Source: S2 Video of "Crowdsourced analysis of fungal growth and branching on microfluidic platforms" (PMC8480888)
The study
In a multi-lab competition, teams grew filamentous fungi in identical microfluidic devices with straight channels and three maze designs, and compared growth speed, branching and passage through the mazes.

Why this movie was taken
It is an example of one fungus in one maze. According to its caption, it shows Rhizopus stolonifer (strain NRRL 66455 in the methods) in the honeycomb maze, a network of narrow channels around hexagonal blocks in which hyphae must make 45-degree turns. Spores were loaded in liquid malt extract-yeast extract medium. Single panel, transmitted light, no fluorescent marker. The caption sets time zero at the frame where the hypha enters the maze. The printed clock runs from 00:00 to 12:30 over 51 frames; the caption says minutes, but hours:minutes (15 min per frame) is more plausible. The methods give 5 min intervals for the competition and 15 min for follow-up runs. There is no scale bar; the paper gives 10 µm as the straight-channel width. The frames carry no species label, so the species rests on the caption and file order.

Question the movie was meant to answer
How do the hyphae grow through the honeycomb maze, which channels do they enter, when, and do they branch at the junctions?

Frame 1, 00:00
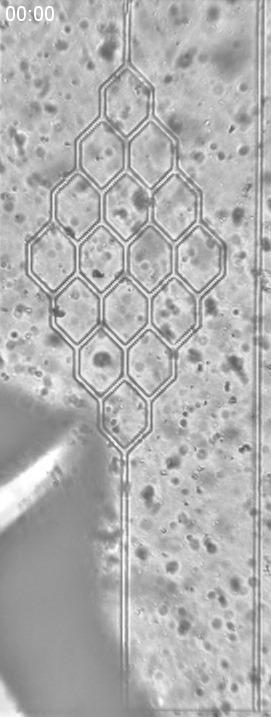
The organism is, by its caption, *Rhizopus stolonifer*, a fast-growing mould of the Mucoromycota. Its hyphae are wide tubes with few cross-walls, so cytoplasm and nuclei can stream over long distances toward the growing end. A hypha extends only at its tip: vesicles carry membrane and wall-building enzymes there, new chitin- and chitosan-rich wall is laid down, and turgor pushes the still-soft apex forward. In related fungi these vesicles gather in a crescent beneath the apex rather than a classical Spitzenkörper. New tips arise when an apex splits or a branch emerges from the hypha's side.

The honeycomb tests how that machinery copes with confinement. Sixteen hexagonal blocks leave a lattice of narrow channels, and each junction makes a tip bend down one arm, branch into both, or stall. Without a marker, contrast comes from refraction at walls and cytoplasm.

At time zero the network is uncolonised: every channel around the hexagons keeps a clear, bright core. The hypha itself is probably just above, in the channel that feeds the upper apex, where a short stretch has lost that clear core, so it should enter from there. The scattered dark bodies mostly lie over the solid blocks and surroundings, so they are probably not spores germinating inside the channels.

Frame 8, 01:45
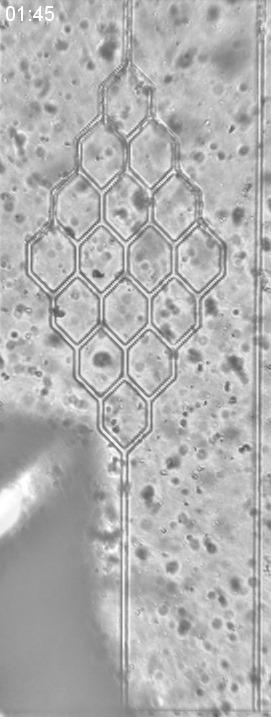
*Rhizopus* enters at the upper apex and sends hyphae down both flanks. Both arms at the apex gain a hypha within one interval, by about 00:30, and both flank hyphae reach the second row by about 01:00. By 01:45 the two fronts have passed the third row and are in the arms leading out to the widest row. Each advances about one side of a hexagon every 15 minutes.

The hyphae also branch inward early. At the foot of the first block each flank puts out an inner branch: the left one reaches the midline and runs down between the second-row blocks by 01:15 to 01:30, while the right one stops about halfway along its arm. These frames cannot separate tip splitting from a side branch at the apex, or exclude a second entering hypha. Each flank front turns outward again after every straight segment. *Neurospora* hyphae similarly recover their heading after deflection (PMC6613077), probably through persistent polarity, though simple wall-following would also fit.

Assuming roughly 10 µm channels, the fronts advance a few micrometres per minute if the clock reads hours:minutes. That matches the 100 to 250 µm per hour reported for *Rhizopus oryzae* in a microfluidic device (PMC8092280); minutes:seconds would imply an implausibly fast rate.

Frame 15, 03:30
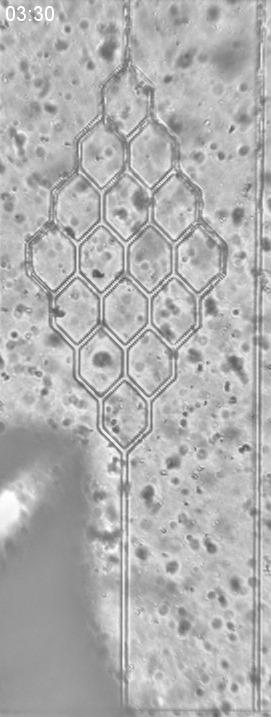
*Rhizopus* stops growing inside the maze. Both flank hyphae keep their early pace around the outermost corners and turn inward by about 02:15 to 02:30, so the first inward turn does not hold them up. Then both fade to a halt by about 02:45, the right one near the foot of the widest row and the left one a little farther, in the fifth row's outer arm. No further advance is visible up to 03:30.

The interior tips stop as well. The hypha between the second-row blocks turns into the left arm below them and halts by about 02:15. Short branches that left both flanks at the top of the outermost blocks also halt partway along their arms by about 02:15. Tips at different turns and on straight stretches all come to rest within about 45 minutes, so a local obstacle is unlikely; a failing supply of cytoplasm, turgor or nutrients from upstream is a better guess.

A hypha in the neighbouring straight channel entered view at about 01:30 and grows on without pause, to roughly the top of the widest row by 03:30. That makes a halt imposed on the whole device unlikely at this stage.

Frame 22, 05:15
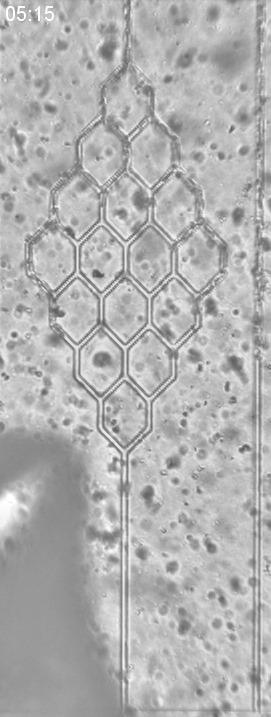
*Rhizopus* resumes growth at about 04:45, and it does so almost together at separate places. Until 04:30 the maze fronts remain where they stopped. Then the left and right flank hyphae, the inner hypha and the right-hand branch beside the outermost block all move on within an interval or so. By 05:15 the left front has turned inward past the fifth row, the right front is in that row's outer arm, and the inner hypha has started down beside the central third-row block. New branches also leave both flanks at the foot of the second row.

The hyphae change inside as growth restarts. Stretches that looked smooth during the halt become coarsely granular, with the change moving toward the tips over the next few frames. Probably fresh cytoplasm flows forward and resupplies the apices, which would explain why tips that share one entering hypha restart together.

The straight-channel hypha kept its speed until about 04:00, slows sharply around 04:15 to 04:30, then moves on more slowly to about the level of the sixth row, also turning granular. Its slowing overlaps the end of the maze halt, so an influence common to both channels, such as temperature or medium, cannot be excluded.

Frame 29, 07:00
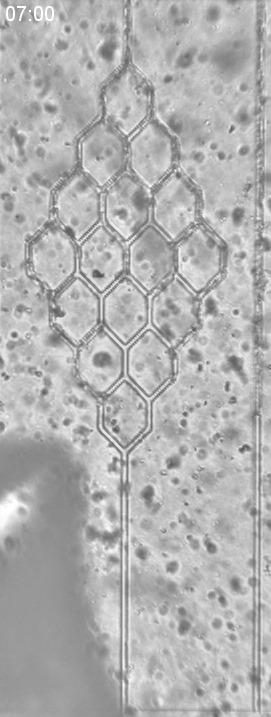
*Rhizopus* is now colonising the honeycomb's interior while its perimeter hyphae keep converging below. The inner hypha runs down beside the central third-row block by about 05:45, turns back to the midline, follows it between the central fourth-row blocks and stops at their foot by about 06:15 to 06:30. Its right-hand branch grows toward a junction that a branch from the right flank also reaches by about 05:30; neither enters the channel below. Another right-flank branch descends beside the outermost block and turns inward to the midline side, ending by about 06:15.

The left flank branches at each junction it passes. One branch stops halfway down the channel inside the outermost block by 05:45, two more fill the next inward arms by about 05:45 and 06:15, and a fourth starts above the last block. The lower right junctions show only short stubs. The parent tips keep advancing, so these are probably side branches into lateral openings, as *Neurospora* makes in channels (PMC6613077).

The left front nears the final block by 06:30 and the right reaches the sixth row's outer arm. Both now move at about a third of their early pace. The straight-channel hypha is slower still, which argues against turning as the main brake. The exit remains clear.

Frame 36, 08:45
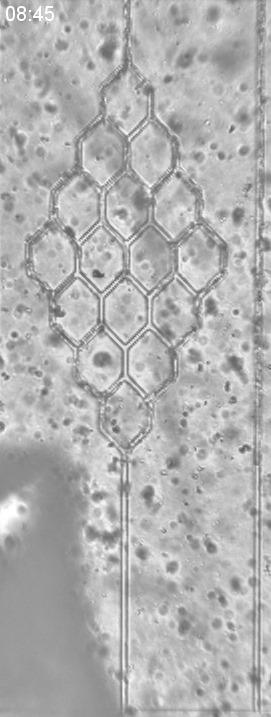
*Rhizopus* brings its left perimeter hypha to the foot of the honeycomb first. The left front fills the last block's vertical outer arm by about 07:30, is partway down the final diagonal by 08:00 and reaches the lower apex around 08:15 to 08:30. By 08:45 its tip has passed just into the exit channel, and a short bulge from it also pushes into the foot of the right-hand arm. The right front turns past the last upper junction around 07:30 to 07:45, but at 08:45 it is only about a quarter of the way along its own final diagonal, so the two hyphae have not met.

A branch from the left flank enters the inner arm above the last block, fills most of it and stops by about 08:15. The other interior tips make no visible advance, and the midline channel between the sixth-row blocks stays clear, so growth is now concentrated in the two perimeter tips.

Both fronts advance steadily at less than a third of their early pace, and the straight-channel hypha is a little slower. A limit shared by both channels, such as declining nutrients or a longer supply path, fits better than the maze geometry.

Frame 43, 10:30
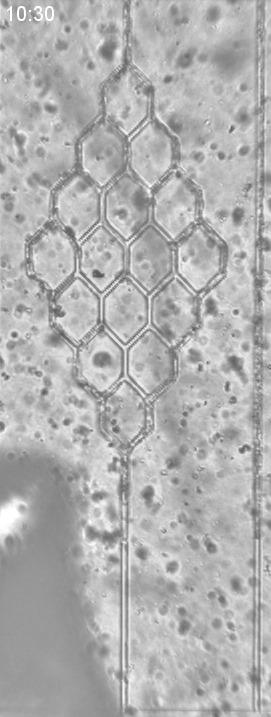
*Rhizopus* has now crossed the honeycomb: the left perimeter hypha continues from the lower apex down the exit channel and fills about its upper third by 10:30. The right perimeter hypha does not contribute. It stops about a quarter of the way along the final diagonal, facing the short bulge that the left hypha sent into the same arm, and the stretch between them stays clear. Hyphae often avoid one another at close range, and a leading tip may also take most of the supply; either could explain why the right tip stops just as the left one passes into the exit.

The exit has no turns, yet the hypha does not regain its early speed at first. Over the same interval the neighbouring straight-channel hypha advances a similar distance, to nearly the same level, and both gain speed from about 10:00 onward. That argues against turning as the main brake and favours an influence common to both channels.

The midline channel above the last block remains clear and the short branch beside it does not advance, so growth is concentrated at the exit tip.

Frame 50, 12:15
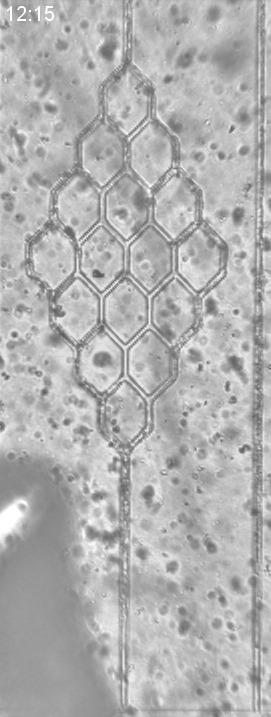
*Rhizopus* now drives its exit hypha down the rest of the exit channel, and it speeds up as it goes. Its tip, level with the straight-channel tip at 10:30, is ahead by 11:00, about two-thirds down by 11:30, and at the channel's mouth by 12:15. It gains roughly half as much again per frame as at the start of the interval, which brings it to about two-thirds or more of its early pace in the upper maze.

The neighbour holds a nearly steady pace through this interval, but that pace is about twice what it showed before the exit hypha got under way. Both hyphae therefore recover speed, and the exit hypha recovers more. Something common to both channels has probably improved, such as supply from the established mycelium behind them. The extra gain in the exit may come from having a single leading tip left to feed, since the right flank and the interior branches have stopped, though two tips cannot decide it.

Behind each front, the hypha first looks smooth and later coarsely granular. Probably vesicle-rich apical cytoplasm gives way to organelles and vacuoles as that stretch matures. The midline channel above the last block stays clear, so I see no new interior branching there.

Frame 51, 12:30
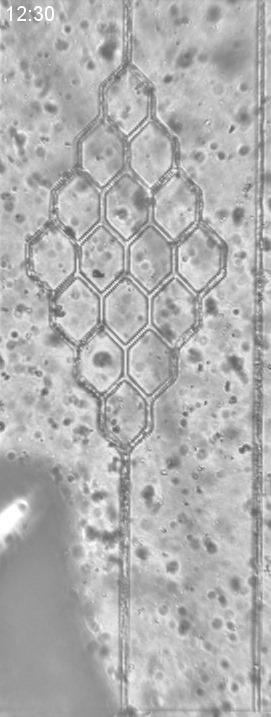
*Rhizopus* appears to leave the device's exit channel in this last interval. At 12:15 its tip was at the channel's mouth; at 12:30 new dark material lies at the mouth and a curved, hypha-like extension runs off along the edge of the open space beyond. Its length is about what this tip has been growing per interval, though one frame cannot prove that it is a hypha. The straight-channel hypha also advances again and is close to its own exit.

The contents of established hyphae keep rearranging. In the upper exit channel the coarse bright and dark bodies have shifted or given way to a more even texture, and the pattern also changes along the flanks. Cytoplasmic streaming of organelles and vacuoles probably explains this, though frames 15 minutes apart cannot show its direction. The inner midline branch has become comparatively still, so some dead ends may be losing active cytoplasm.

Overall, the fungus branched at or near the entrance, followed both outer flanks, halted for nearly two hours and then resumed. Its left hypha entered the exit channel at about 08:45, while the right one stopped short of the apex. It branched inward at many junctions, but the midline channel above the last block stayed clear. Persistent polarity and wall-following both remain possible.

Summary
*Rhizopus stolonifer*, identified by the caption, grows at its hyphal tips. Turgor pushes the soft apex forward while vesicles deliver wall material, and wide, sparsely septate hyphae supply these tips from behind. In the honeycomb, hyphae entered both arms at the upper apex by about 00:30 and followed both outer flanks at about one hexagon side per 15 minutes. They also sent inner branches from the first block's foot by 01:00. All tips in the maze stopped between about 02:00 and 02:45. At about 04:45 both flanks and interior branches resumed almost together, as smooth stretches turned granular. They then grew at about a third of their early pace, and branches entered many interior arms by 07:00. The left hypha reached the lower apex by 08:30 and was in the exit by 08:45, while the right one stopped about a quarter of the way along its final diagonal. The exit hypha filled a third of the channel by 10:30, sped up, reached its mouth by 12:15 and appeared to emerge by 12:30.

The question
The movie answers most of this. Hyphae entered at the upper apex, took both outer flanks (01:45), turned inward past the widest row by 02:30, halted until 04:30, converged toward the foot (08:45) and left through the exit on the left hypha alone. They did branch at junctions: the left flank sent a branch into the inner arm at every outer junction, while the right did so mainly in the upper half, with short stubs below. Most interior branches stopped within a few hexagon sides, and the midline channel above the last block stayed clear to 12:30. The frames cannot fully separate tip splitting from lateral branching, or exclude two hyphae entering together.

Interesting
1. Growth in the maze halted for nearly two hours and restarted together in separate tips. The straight-channel hypha grew through most of the halt, and the paper's square-maze movie of the same species shows no such standstill. A gap in supply from the shared parent hypha is a plausible cause; a disturbance to the medium or temperature is another. Confidence is high for the pattern and low for the cause. Imaging the whole mycelium with a cytoplasmic marker, and logging temperature, would test it.

2. The right perimeter hypha stopped facing a short bulge of the left one, with clear channel between them, just as the left tip entered the exit. Mutual avoidance or competition for supply could explain it. Confidence is high for the arrest and low for the mechanism. Laser-cutting the left tip before it arrives would separate these.

3. Both the exit and straight-channel hyphae sped up from about 10:00, the exit hypha more. Meanwhile the inner midline branch became comparatively still, while the flanks kept changing. The fungus may withdraw cytoplasm from some dead ends to feed leading tips. Confidence is high for the speeds and low for the link. Nuclear and vacuole dyes with imaging every few seconds would test it.

